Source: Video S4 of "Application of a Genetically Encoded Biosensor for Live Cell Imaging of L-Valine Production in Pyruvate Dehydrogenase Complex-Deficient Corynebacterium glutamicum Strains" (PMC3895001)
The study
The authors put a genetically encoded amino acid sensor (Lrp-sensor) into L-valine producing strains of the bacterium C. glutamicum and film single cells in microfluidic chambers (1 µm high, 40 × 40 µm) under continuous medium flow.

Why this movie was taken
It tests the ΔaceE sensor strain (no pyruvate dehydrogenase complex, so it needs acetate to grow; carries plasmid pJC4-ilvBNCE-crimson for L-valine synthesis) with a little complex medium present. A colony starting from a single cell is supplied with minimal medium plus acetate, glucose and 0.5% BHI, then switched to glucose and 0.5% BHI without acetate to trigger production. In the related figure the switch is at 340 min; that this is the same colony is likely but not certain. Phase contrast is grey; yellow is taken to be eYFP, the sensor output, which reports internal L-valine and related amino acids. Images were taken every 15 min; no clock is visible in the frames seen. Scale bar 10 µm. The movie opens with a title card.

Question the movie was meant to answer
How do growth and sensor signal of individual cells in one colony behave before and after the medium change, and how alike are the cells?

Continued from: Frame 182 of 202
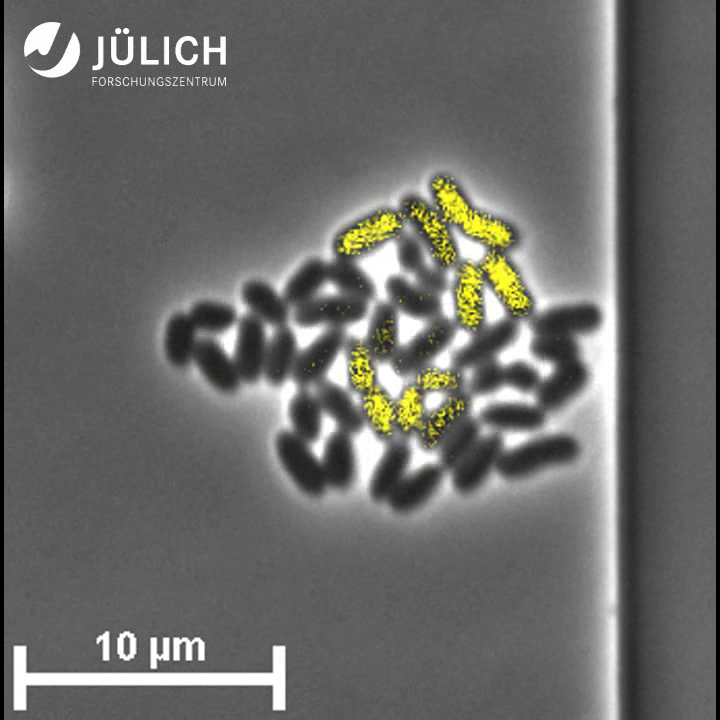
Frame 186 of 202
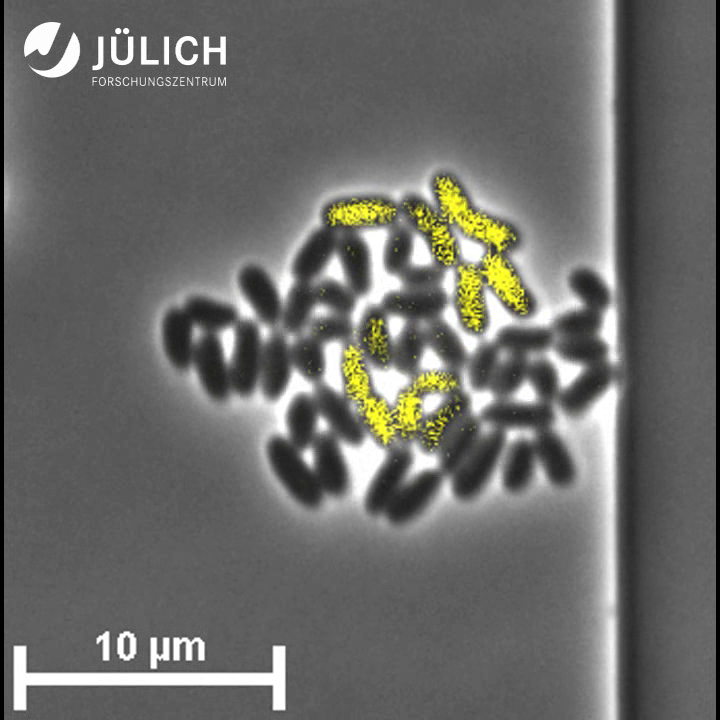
The fast lineage goes through another burst of divisions, growing from the mid-thirties to about forty cells, and about half a dozen of its cells split between the same two sampled images. Near the wall, a curved rod of about 3 µm snaps into a wide V of daughters about 2 µm long. Such near-synchrony fits recent common ancestry and similar growth rates, with no sign that missing acetate limits these cells. Their outward push brings the outermost cells against the chamber wall and tips the left original producer level.

Some cells carrying faint eYFP specks, in the centre and toward the left, are among those that divide, and their daughters stay only faintly speckled. Weak sensor activation is therefore compatible with cycling, with dilution probably holding eYFP down. The second producer set behaves differently: the recently divided left pair and the isolated central cell brighten without another clear division, as expected if growth slows while internal amino acids rise.

The five original producers still do not separate. The brightest keeps its bend, so a late septum remains possible but unproven.

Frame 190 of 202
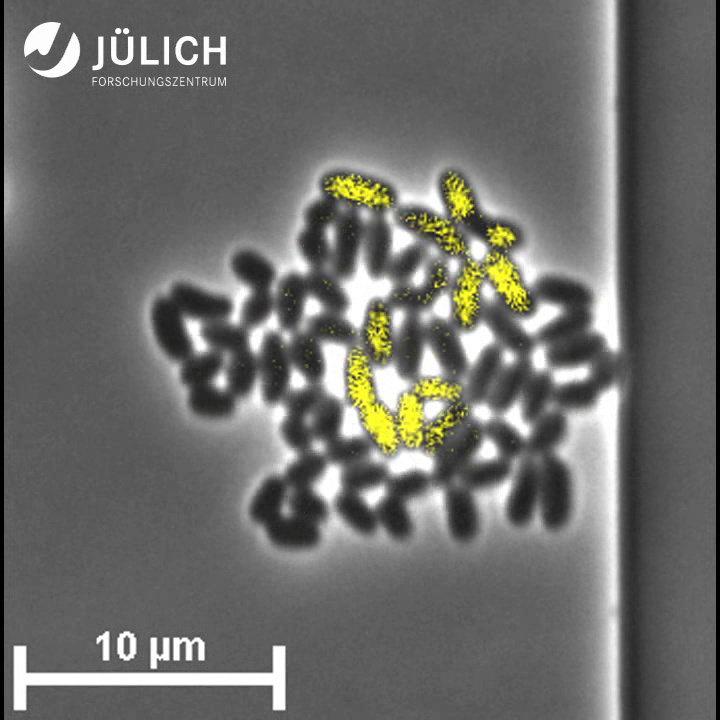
One of the original producers finally divides, so strong sensor output and the long growth stall did not permanently block its cell cycle. The brightest cell's bend becomes a constriction and then two daughters, confirming the late septum suspected earlier; the original group now has six cells. A committed septum finishing slowly, or slight growth on BHI, could explain this. A stretch beside the division site goes dark at the same moment, within a single image step, while the signal at the cell's outer end stays. Growth cannot dilute a protein that fast, and soluble eYFP should even out along one open cytoplasm. The dark stretch is therefore probably a separate compartment that leaked its contents at the split, although a local tilt out of focus cannot be excluded.

The fast lineage rises from about forty to over fifty cells, with many more snapping divisions and no sign of running out of nutrients. In its centre, a weakly lit rod gains eYFP and splits into unequal V-shaped daughters, the shorter one with denser signal. The isolated central cell brightens without dividing, showing that internal amino acids are rising unevenly among relatives.

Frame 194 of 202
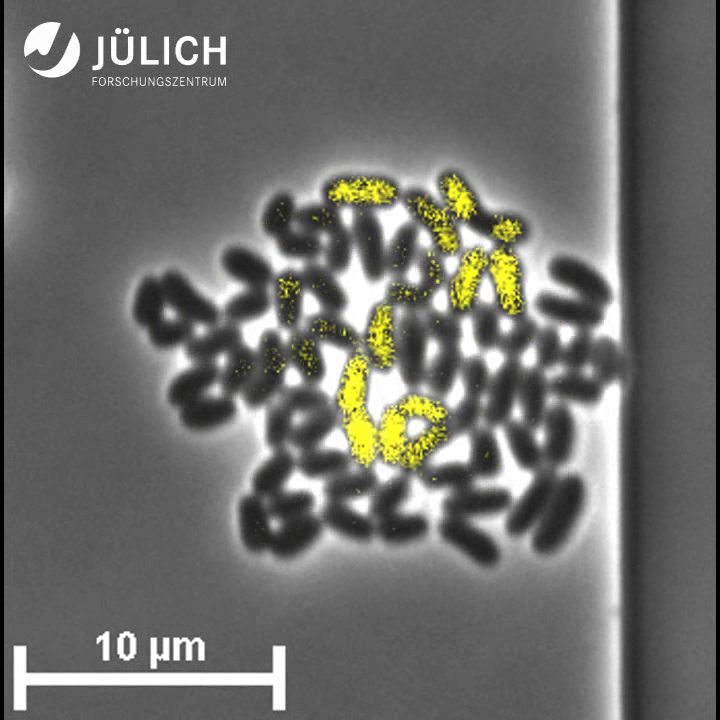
The shift toward sensor output is widening within the fast lineage: several cells left of the colony's centre that earlier carried only faint specks now show clearer eYFP, and they gain it over successive images without an obvious split. Internal valine or related amino acids are probably rising in them while growth dilution falls. The second producer set is further along, as its ring-forming cells fill almost evenly and the last, patchier one catches up.

Outer cells stay dark and keep snapping into V pairs. Slower interior growth, perhaps from local depletion of BHI nutrients, could contribute, but some dark cells touch bright ones, so position or shared valine alone does not explain the pattern. Loss of the *ilvBNCE* plasmid by the whole lineage becomes less sufficient as an explanation, although chromosomal genes could still make valine and copy number could vary.

The six original producers show no further division, so the recent split has not restarted sustained proliferation.

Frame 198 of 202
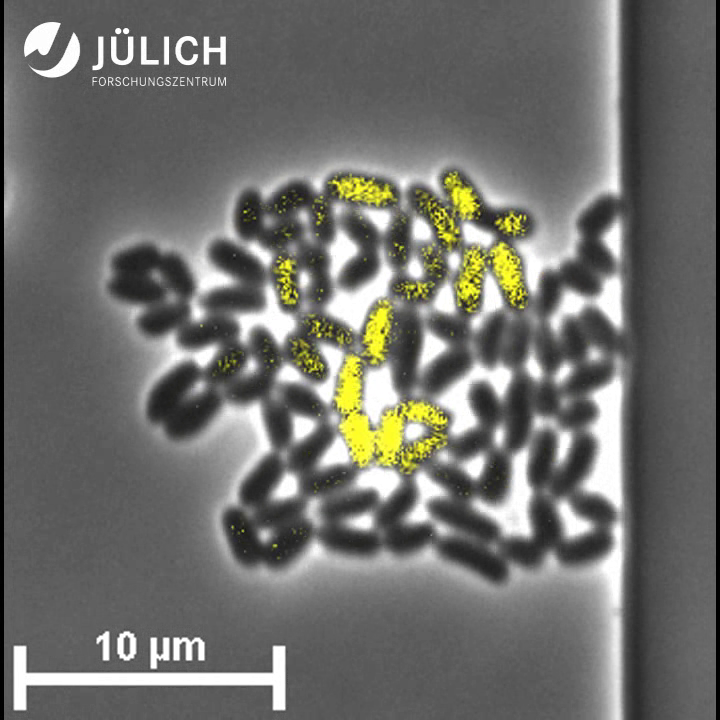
The fast lineage is now dividing most vigorously on its wall-facing side while sensor output spreads through the opposite half. Two pairs of long, dark sisters near the wall divide at the same sampled step, all four cells splitting. Such synchrony fits sisters inheriting similar size and metabolism, and more splits follow nearby, taking the lineage to roughly seventy cells.

Away from the wall, the rods left of centre gain denser eYFP without clear division, and faint specks appear in a top-left edge group, probably as internal valine or related amino acids begin to rise there. These faint signals remain close to the display threshold.

This pattern weakens my earlier suggestion that interior nutrient depletion drives the switch: cells at the open edge are starting to light up, while those crowded against the wall stay dark and keep dividing. Differences inherited along sublineages are likelier. The strong producers, original and second-set, show no new division.

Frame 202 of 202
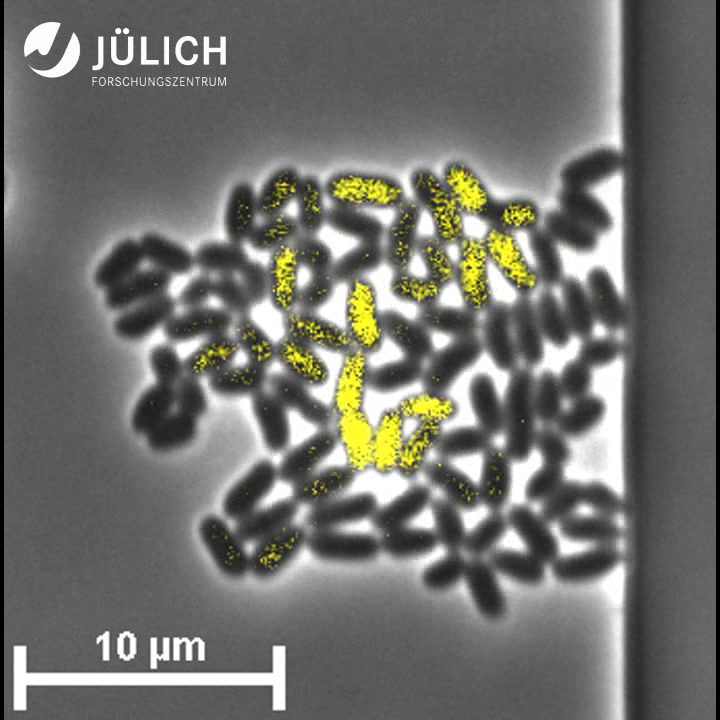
The colony ends as a mosaic: the fast lineage keeps proliferating, now probably to more than eighty cells, while weak eYFP spreads among its scattered branches. Two thick dark rods at the left edge snap into a tight cluster, and another dark pair along the lower border opens into a star of daughters. Growth without supplied acetate thus persists to the end.

Left-central rods gain eYFP, as do the upper left group and one of two neighbours at the lower left edge. A few cells below the second producer set also light up, so activation is not confined to one side. Internal amino acids are probably rising independently in several branches. The second set's ring opens as two neighbouring cells swing apart, the upper one still brighter than the lower. They are separate cells pushed by surrounding growth rather than a new division, so the strongest signal in this lineage still sits in cells that have nearly stopped dividing.

The original producers still show no further division. Removing acetate therefore did not switch the colony uniformly: strong output usually accompanied slow growth, but a dark, fast lineage took over. Its cause, plasmid change or suppressor, remains unresolved here.

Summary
Without pyruvate dehydrogenase, these *C. glutamicum* cells need another source of acetyl-CoA, such as acetate. With acetate, glucose and BHI (frames 28–96), two cells elongated and snapped apart to make five, without visible eYFP; growth slowed, and the upper pair had nearly stalled by 86–96. After the switch title (frame 97), a sixth cell appeared and eYFP specks emerged (110), then strengthened (112). By frame 138, five cells had nearly stopped growing and filled with eYFP, probably because pyruvate was diverted into valine that activated Lrp. One lineage stayed dark and kept dividing, reaching about 17 cells at 164, 40 at 186 and probably over 80 at 202. From 164, some descendants gained clear eYFP. One bright original cell divided by 190.

No clock is visible. Each image is held for two frames, giving 34 intervals before the switch and 46 after. Those 34 intervals make exactly 340 min if images came every 10 min, or 8.5 h at the stated 15 min, so production lasts about 7.7 or 11.5 h. Colony area needed about 30 images to double before the switch (about 5 or 7.5 h); the fast lineage needed about 7 (about 1.2 or 1.8 h).

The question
The movie answers partly. Before the switch, cells were alike in showing no visible eYFP, but not in growth: by 86–96 the upper pair gained at most 2% in area while the lower left cell gained 12%. The stalled pair lit up first (110–112), and the dark lineage came from a daughter of that growing cell. Afterwards cells diverged sharply. Five became bright and nearly arrested, while one lineage proliferated (112–164) and later became mixed itself (164–202). High eYFP usually accompanied slow growth, but not strictly, since lit cells divided at 164–166, 182 and 190.

The heterogeneity is clear; its cause is not. eYFP reports several amino acids, lags behind them and depends on growth dilution. Display thresholding hides weak signal. In Video S1, the same strain without BHI grew steadily on acetate, then slowed strongly and lit up almost throughout. That fits a role for BHI in the split, though one colony each is thin evidence.

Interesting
1. One cell founded a lineage that grew three to four times faster without supplied acetate than the colony had with it (138–202). Growth is certain; the ratio assumes equal imaging intervals. Its pace resembles Video S1 on acetate, so the slow start may be the oddity. In Video S5, a related strain with BHI, three of six small colonies also produced dark growing cells, which makes a rare new mutation less likely. Plasmid loss, a suppressor already present or a metabolic switch to BHI could explain it. Imaging crimson, then recovering and sequencing these cells and regrowing them without acetate or BHI, would help separate these.

2. eYFP reappeared in scattered branches of that lineage, first a central cluster (164–186), later edge cells (194–202). I am fairly sure of this. It makes a shared sensor defect or complete loss of valine synthesis unlikely, and suggests heritable, unstable metabolic states. Lineage tracking with eYFP and crimson quantification could separate ancestry from position.

3. A strong producer divided after a long stall, and a stretch beside the division site lost its signal within one image and stayed dark (190, 202). The division is clear; the dark stretch could be a leaked compartment or a focus effect. The division may mean slow septum completion or leftover growth capacity. Labelling new wall and septa with fluorescent D-amino acids, alongside raw eYFP measurements and a membrane-integrity dye, would test this.

